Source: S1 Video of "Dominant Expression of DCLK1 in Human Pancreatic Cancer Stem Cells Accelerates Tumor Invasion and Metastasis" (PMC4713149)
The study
The authors work with human pancreatic cancer cell lines and ask what doublecortin-like kinase 1 (DCLK1) does in them, by lowering or raising its level in culture, in mice and by examining patient samples.

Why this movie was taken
It belongs to the gain-of-function part. KLM1 cells, a human pancreatic cancer line with mutant KRAS, were transiently transfected to overexpress GFP-tagged DCLK1 and filmed alive in culture. Green marks cells carrying DCLK1-GFP; the grey transmitted-light image shows all cells. Cells without green are in the same field; the paper does not say what they are, but they are probably KLM1 cells without detectable DCLK1-GFP. Single panel, with no clock. The paper's time-lapse experiment lasted 15 h, and the movie probably covers it, but neither this nor the frame interval is stated for the file. The white bar is unlabelled; it is probably 20 µm, as in the matching figure.

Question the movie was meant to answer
How do the shape and position of cells overexpressing DCLK1-GFP behave over time?

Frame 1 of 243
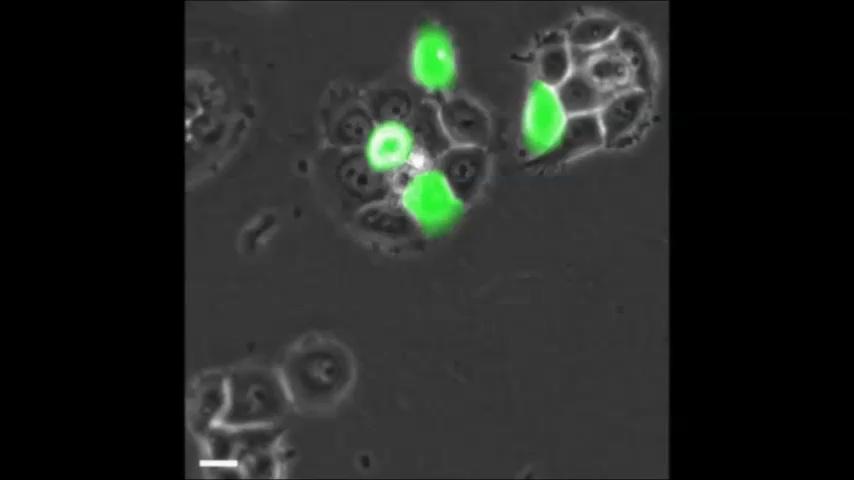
KLM1 cells are epithelial-type cancer cells that grow as cohesive islands. Neighbours adhere along shared borders, and cells at the rim spread a thin lamella onto the dish, so leaving an island means loosening those contacts and polarising the cytoskeleton. DCLK1 joins microtubule-binding doublecortin domains to a serine/threonine kinase; in neurons, related doublecortin proteins stabilise microtubules and support migration. The experiment asks whether excess DCLK1 changes how these cancer cells hold their shape and place, with the unlabelled neighbours as an imperfect internal comparison.

At the start, the islands are intact: unlabelled cells are flat and polygonal, with visible nuclei and tight, phase-bright borders, and the central island has a broad lamellar skirt. Four cells carry DCLK1-GFP, all in or touching an island. One is angular and wedged among its neighbours, one is tapered along the edge of the neighbouring island, and one is a compact oval at the central island's outer margin. The fourth is rounded with a bright phase halo, so it is probably weakly spread, though division or stress could look the same. The GFP signal fills these cells and is too saturated to show whether DCLK1 lies on microtubules. A single frame cannot show whether any of them is moving.

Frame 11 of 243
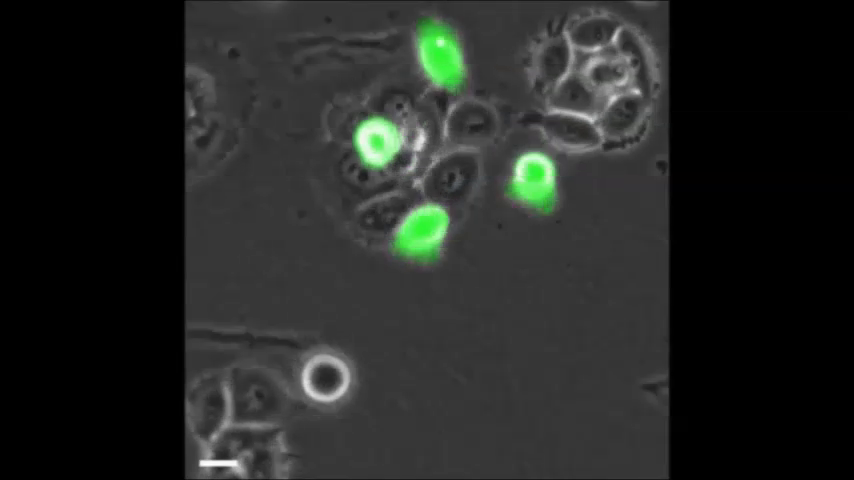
Two DCLK1-GFP cells are polarising and leaving their places. The cell along the neighbouring island's edge first extends a thin process into open dish. It then lets go, ending about one cell length from where it started and separated from its island by only a narrow gap, with a rounded, phase-bright body behind a dimmer, fan-shaped front. Protrusion followed by release and body contraction fits active migration more than passive shedding. The wedged cell likewise narrows and moves toward the central island's rim with a thin front outward. DCLK1 may help by stabilising microtubules behind the front, but the saturated signal cannot test that. The movie updates in steps, so how fast the cell let go is unresolved.

The other two labelled cells shift only slightly, and the rounded one stays rounded, so the response is uneven.

Unlabelled neighbours mostly stay in their islands, reshaping around the vacated spaces. One at the lower island has rounded into a phase-bright sphere, probably entering mitosis, though stress or detachment could look similar.

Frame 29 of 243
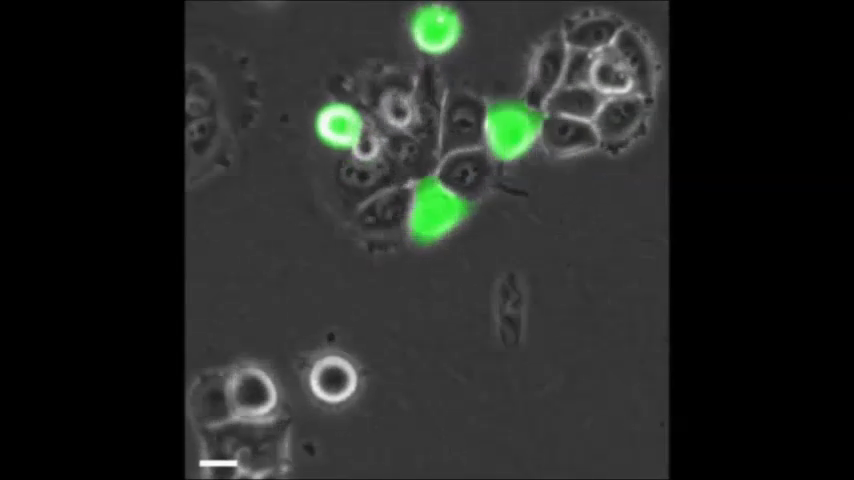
The DCLK1-GFP cells stay restless, but moving does not mean leaving for good. The cell that had let go of the neighbouring island first touches it again, then flattens into an angular shape against the central island, and finally wedges between the two. It can still spread and attach, which supports active migration over shedding. The formerly wedged cell elongates along the central island's rim, then broadens into a triangle and pushes a corner back between unlabelled neighbours. Both cells are probably exchanging old adhesions for new ones.

The oval cell at the opposite margin does the reverse: it draws off the central island's rim and rounds up, losing its tapered shape. The always-rounded cell now moves to the island's outer edge without spreading, by weakly adhesive crawling or by displacement from its neighbours.

Unlabelled cells mostly keep their places and borders. Beside the always-rounded cell, a tight pair of small phase-bright bodies comes apart into two separate little spheres, probably daughters of an earlier division. The lower island's earlier sphere has not divided, so mitosis remains unproven there, and a second cell in that island has rounded, so rounding is not specific to DCLK1-GFP.

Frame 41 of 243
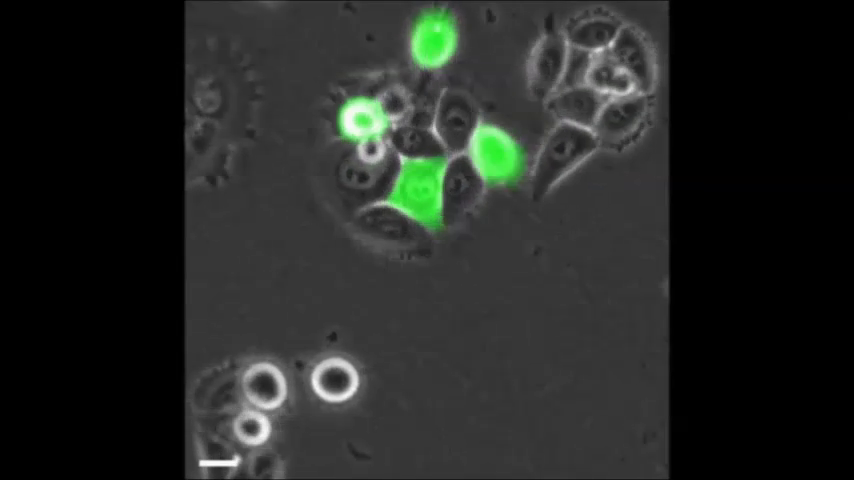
Overexpressed DCLK1 does not prevent KLM1 cells from rejoining an epithelial sheet. The triangular DCLK1-GFP cell moves inward from the central island's margin and flattens into a polygon with sharp borders against its neighbours. Its dimmer signal and newly visible nucleus probably reflect thinning as it spreads, rather than loss of DCLK1.

The bridging cell instead keeps trading attachments. It first shifts into a gap in the neighbouring island and broadens with an extension toward the central island, then lets go, shortens and slides along that island's rim. Adhesion turnover and contraction probably drive this shuttling. The cell that had rounded beyond the rim stretches toward the island and then shortens, so its loss of polarity was reversible. The always-rounded cell shifts inward without spreading.

Unlabelled cells are not static: one in the neighbouring island extends a tapered end into the vacated space, and another in the lower island rounds up. Shape change alone is therefore not specific to DCLK1-GFP; repeated relocation distinguishes the labelled cells better.

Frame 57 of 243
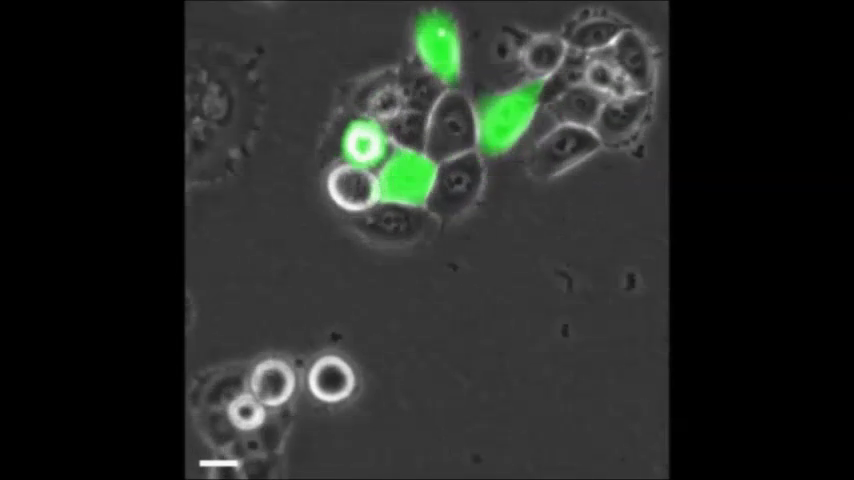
The shuttling DCLK1-GFP cell crosses between islands again, and this crossing shows its steps. It stretches from the central island to the neighbouring island's tapered cell, releases its rear contact, and spreads along that cell with a sharp border. It then swings back, ending with its body against the central island and a narrow process to the other. Making new contacts before releasing old ones fits adhesion turnover with rear contraction, not drift.

The polygonal DCLK1-GFP cell stays integrated but compacts, its signal brightening and hiding the nucleus, which supports thickness as the cause of its earlier dimming. The outlying labelled cell repeatedly points a tapered end toward the central island, while the always-rounded one shifts along the rim without spreading.

Beside the polygonal cell, a flat unlabelled cell quickly becomes a phase-bright sphere and its distinct nucleus disappears. This is probably mitotic entry, but no division is visible yet. The neighbouring island's tapered cell retracts its point and another cell there rounds, so unlabelled cells also remodel, mostly in place.

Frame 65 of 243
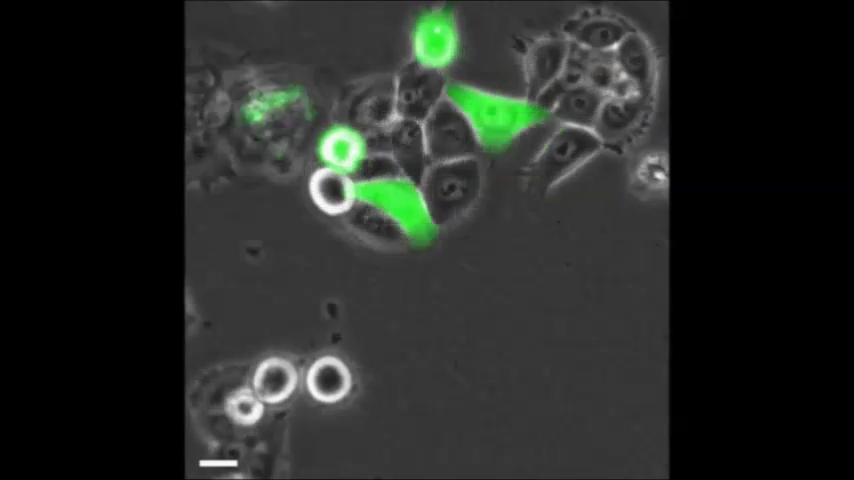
The integrated DCLK1-GFP cell is now moving through the epithelial sheet. It pushes one corner into the junction between two unlabelled neighbours, elongates along that seam and reaches the central island's rim with a dimmer, probably thin, front. Unlabelled cells close in behind it, so the sheet rearranges without opening a gap. It probably advances by exchanging junctions while actin drives the front.

The shuttling cell spans both islands. It spreads until its nucleus shows, stretches into a taut bar, then keeps both ends attached while broadening sideways over open dish. Tension between two anchors probably gives the bar its straight sides. The outlying labelled cell loses its taper and rounds again.

The always-rounded cell and its unlabelled spherical neighbour shift outward together, favouring displacement by the sheet. That sphere has not divided, and the neighbouring island's rounded cell re-spreads as a single cell, so rounding alone is weak evidence for mitosis. The grainy, patchily fluorescent body appearing abruptly outside the island is probably drifting cell remains.

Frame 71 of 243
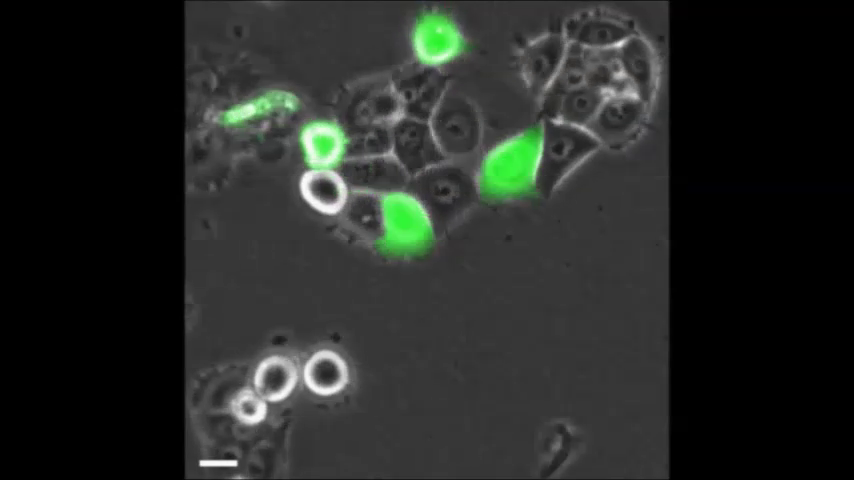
The integrated DCLK1-GFP cell completes its passage to the central island's rim by pulling its rear out of the sheet. Its dim front broadens over open dish while a tapered tail still lies between neighbours; the tail then shortens and the body thickens at the rim. The unlabelled cells on either side meet along a new phase-bright border where the tail had been. This supports junction exchange: the cell gives up its neighbours one by one and the epithelium reseals, probably as actomyosin contraction draws in the rear.

The shuttling cell releases the neighbouring island, recoils into a compact oval against the central island, then slides along that rim and spreads a sharp border on the neighbouring island's pointed cell. The recoil fits release of the tension suggested earlier. The outlying labelled cell grows only a small point.

The patchy fluorescent body condenses into a rod but stays nearby, weakening my earlier suggestion that it is drifting; it could be adherent remains or a damaged cell. Unlabelled islands largely hold their arrangement.

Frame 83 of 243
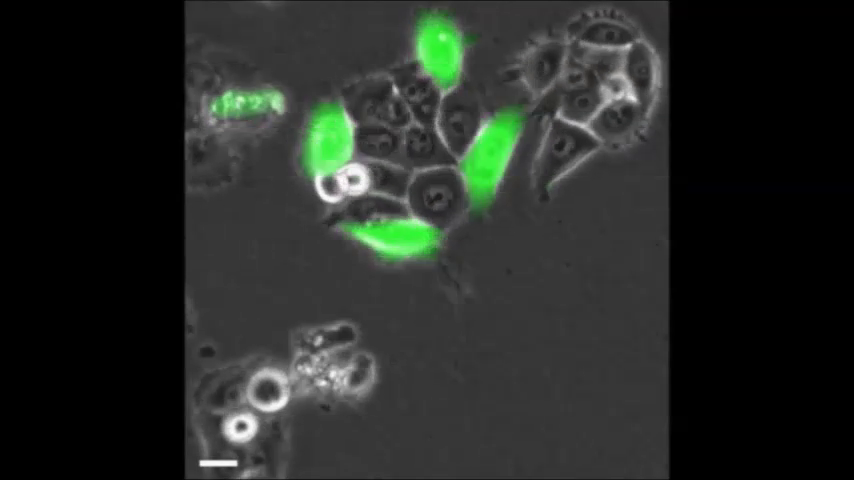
All four DCLK1-GFP cells now settle along the central island's rim, including the one that had stayed rounded. That cell puts out a thin skirt, then flattens into a dimmer oval with a sharp border on the island, so its weak adhesion was reversible and it was neither dying nor unable to spread. The outlying cell extends a point that reaches the island. The cell that left the sheet rounds, then elongates along the rim. The shuttling cell spans both islands, frees itself from the pointed neighbour and lies against the central one. DCLK1-GFP cells thus keep changing shape while remaking contacts.

The unlabelled sphere beside the newly spread cell pinches into two similar, smaller spheres, which strongly supports mitosis for that cell. A lower-island sphere ends differently: it blebs, then abruptly breaks into grainy lobes. It had been round for about 22 image updates, against about 8 for the sphere that divided, so a long mitotic arrest is likely. Cells leaving such an arrest may die or slip out of mitosis alive (PMC3006339), and the lobes alone do not decide between these. The patchy fluorescent body becomes more granular without travelling, favouring adherent remains.

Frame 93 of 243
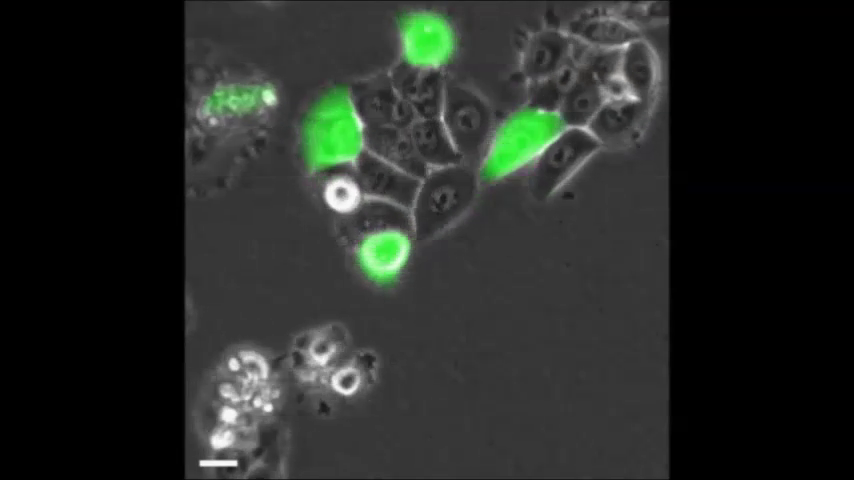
The shuttling DCLK1-GFP cell makes another complete crossing, and this time spreading comes before contraction. It stretches from the central island to the neighbouring one, then flattens between them until its nucleus and nucleolus show. As it gives up most of its old border, the unlabelled rim cells spread into the vacated margin. Its body finally shortens into a notch in the neighbouring island, leaving a tapered rear toward the central one. This again fits new adhesions forming ahead of rear release.

The other labelled cells diverge: the once-rounded one broadens against the island, while the outlying cell withdraws its point and rounds, as does the cell that left the sheet. High DCLK1 therefore does not impose one shape.

One daughter sphere is no longer distinct; it may have flattened. In the lower island, two unlabelled spheres that had been round for about 17 and 21 image updates break into bright globules at the same step; apoptosis or a blebbing exit from arrested mitosis could each do this. The lobed cell beside them now contains two rounded bodies, which favours abnormal division over death there.

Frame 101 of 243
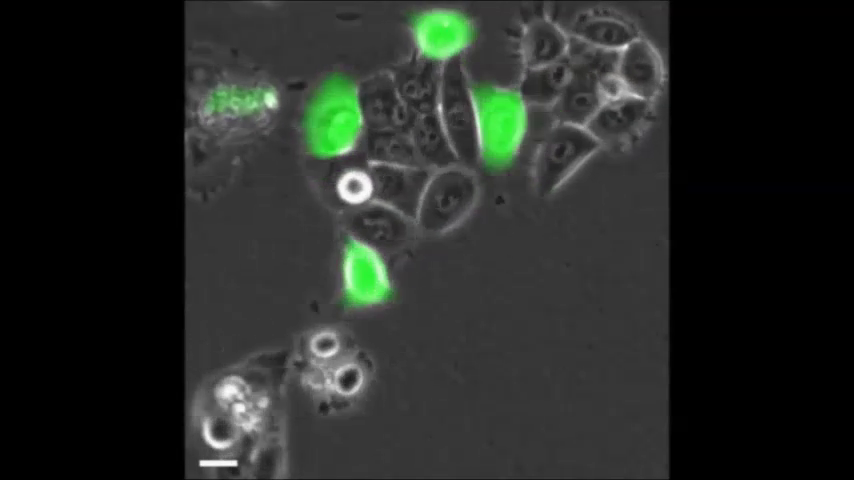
The shuttling DCLK1-GFP cell reverses polarity and returns to the central island. It first withdraws its tapered rear into a blunt oval while staying anchored in the neighbouring island's notch. That same side then broadens into a front, forms a sharp border with a central-island rim cell, and only afterwards lets go of the notch. Actin-driven spreading at the former rear, followed by contraction toward the new contact, could explain this switch. The unlabelled rim cell narrows beside it, probably squeezed or stretched along the new border, so the labelled cell's movement may also deform its host island.

The DCLK1-GFP cell at the island's lower tip stretches outward and becomes kite-shaped, its broad end toward open dish and its point still touching the island. The one at the opposite rim broadens sideways, while the once-rounded cell stays attached, its nucleus outline now visible.

The remaining unlabelled sphere has not re-spread. In the lower island, the globules cluster beside a large crescent-rimmed body, possibly a swollen dying cell or a vacuole; its origin is unclear.

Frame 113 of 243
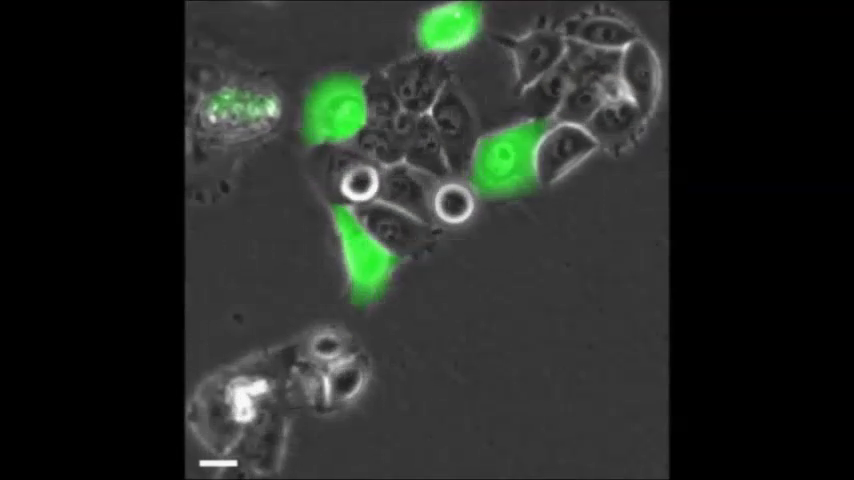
An unlabelled cell at the central island's margin rounds up, probably entering mitosis. It first draws in its edges, then becomes a smooth sphere whose nucleus and nucleolus are no longer distinct. Actomyosin tension with loosened adhesion would explain this, but it has not divided.

The shuttling DCLK1-GFP cell slides along the rim, flattens until its nucleus shows, and swings outward to join the neighbouring island's pointed cell, whose facing border now curves inward around its nucleus. Behind it, the narrowed central-rim cell widens again, supporting reversible deformation by the labelled cell.

The lower-tip DCLK1-GFP cell stretches both ways, one end along its island and the other reaching the lower island. It then withdraws the far end and broadens against its home neighbour, so touching a new cell does not ensure capture. The opposite-rim cell shifts outward and its contact becomes less clear.

In the lower island, the crescent-rimmed body disappears and the globules compact, favouring a transient vacuole or swollen remnant. One rounded body nearby gains a straight border, making viable cells more likely there.

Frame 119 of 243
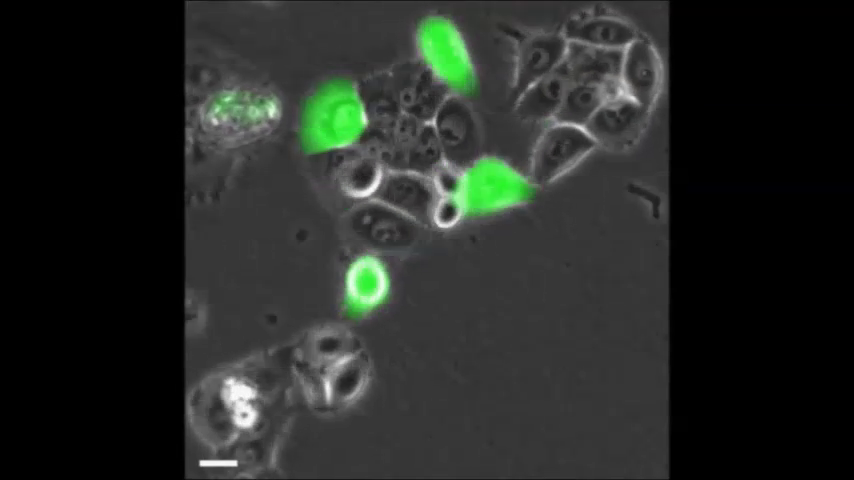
The newly rounded unlabelled cell at the central island's margin divides: the single sphere is replaced by two smaller, similar ones sharing a border. This confirms that its rounding was mitotic. Both daughters stay at the margin, so the island keeps them, while the older sphere loses its even halo and broadens, probably starting to re-spread.

The shuttling DCLK1-GFP cell swings back against these daughters as it thickens and hides its nucleus, then draws its far side into a point toward the neighbouring island. The cell there loses its inward-curved border and becomes angular, so that deformation was also reversible.

The lower-tip DCLK1-GFP cell abruptly releases its island and rounds into a phase-bright body with a short tail pointing away. Its unlabelled neighbour broadens into the vacated margin. Adhesion loss plus contraction fits, though mitosis remains possible. The opposite-rim cell instead elongates and reaches an island rim cell.

In the lower island, the rounded bodies flatten and share clear borders, further favouring viable cells.

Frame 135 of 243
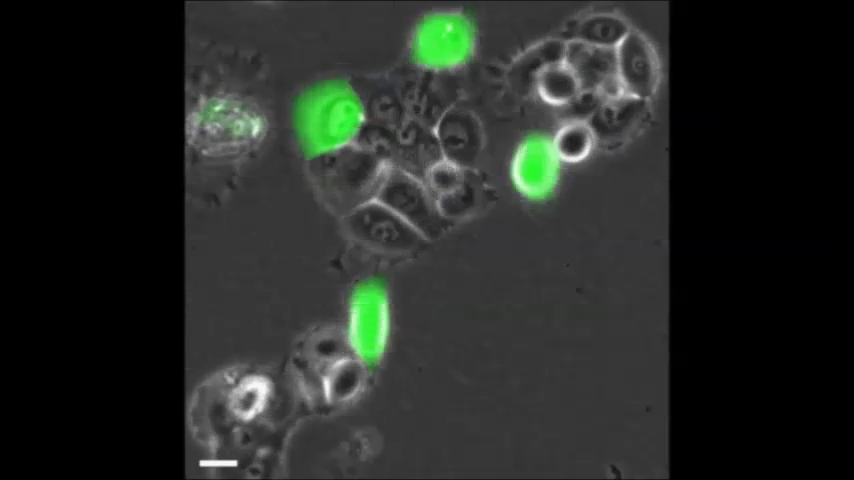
Two DCLK1-GFP cells finish moves between islands. The shuttling cell first withdraws its point, then flattens until its nucleus shows while extending toward the neighbouring island. Its border with the central-island daughters becomes straight, and it then releases them abruptly and shortens into a phase-bright oval against the other island. This again fits spreading ahead of contractile release. The lower-tip cell alternates stretching and rounding as it crosses open dish, then elongates along the lower island; it stays undivided, making mitosis a less likely reason for its earlier rounding. The opposite-rim cell withdraws its inward end and thickens, whereas the once-rounded cell holds its contact, so mobility remains uneven.

Division does not loosen the unlabelled daughters from their island: one flattens into the vacated margin, while the other lags as a small sphere. The older sphere re-spreads fully. In the neighbouring island, two cells round up in place, including the formerly pointed one; they are probably entering mitosis, but neither has divided.

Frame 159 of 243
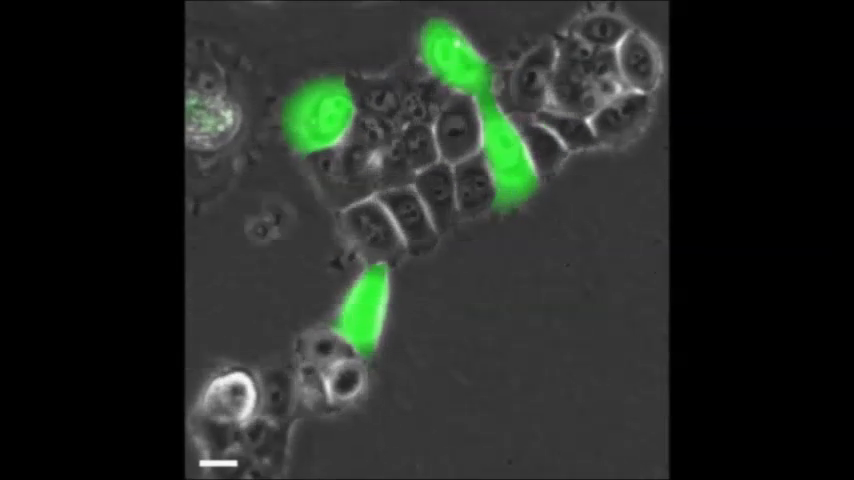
The gap between the central and neighbouring islands closes, with the shuttling DCLK1-GFP cell wedged in the seam. It flattens toward the central island, joins a rim cell there, and thickens while leaving the neighbouring island's spheres. It then stretches along the seam into a bar with a sharp border on each side. From its end it extends a narrow process, while the opposite-rim DCLK1-GFP cell, after repeatedly forming and blunting a point, elongates to meet it. Their signals now merge, so contact is clear but a junction is not.

Unlabelled cells help close the gap by dividing: the neighbouring island's lower sphere becomes two that flatten against the bar, confirming mitosis, and the upper one probably does the same. The central island's lagging daughter also spreads, building straight borders. Division thus expands the sheet, whereas the labelled cell crosses space by remodelling adhesions. In the lower island, the compact globules give way to one large, crescent-rimmed rounded cell, so a cell there probably survived its break-up.

The lower-tip DCLK1-GFP cell stays on the lower island, its other end reaching toward its former host. The once-rounded one remains spread and attached.

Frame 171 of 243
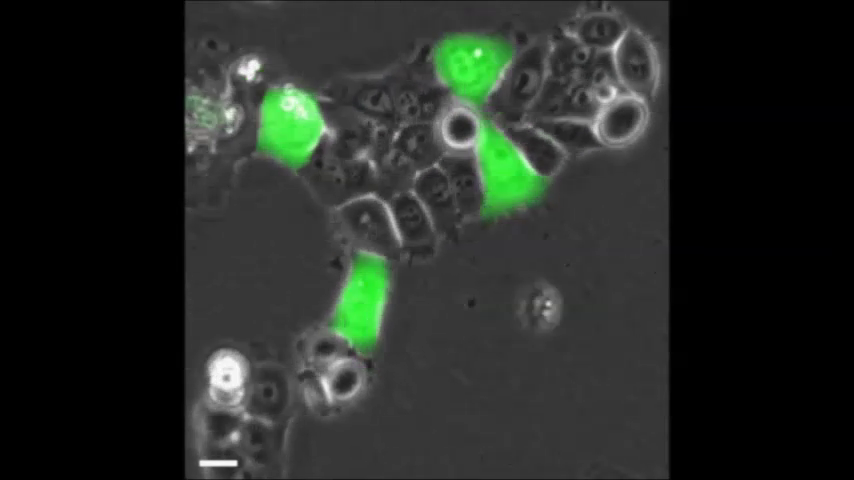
The contact between the two DCLK1-GFP cells in the seam proves brief. The shuttling cell first withdraws its process and compacts into a block at the far end of the seam, then sends a new point back past an unlabelled sphere while its base broadens over open dish. The opposite-rim cell meanwhile flattens into a triangle, and their tips meet again. This argues against a stable junction or cell fusion and favours repeated protrusion and retraction.

The lower-tip DCLK1-GFP cell broadens its leading end against its former host, bridging two islands. The once-rounded one shifts outward, reducing its island border to a corner while its outer side straightens, probably against the flat cell there. Bright granules now overlie it; stuck or engulfed cell remains are both possible.

Two flat unlabelled cells, one beside the seam and one in the neighbouring island, round into spheres in place, probably for mitosis. In the lower island, the crescent-rimmed rounded cell is abruptly replaced by two unequal, very bright globes; their unequal size fits abnormal division or death, and neither is settled.

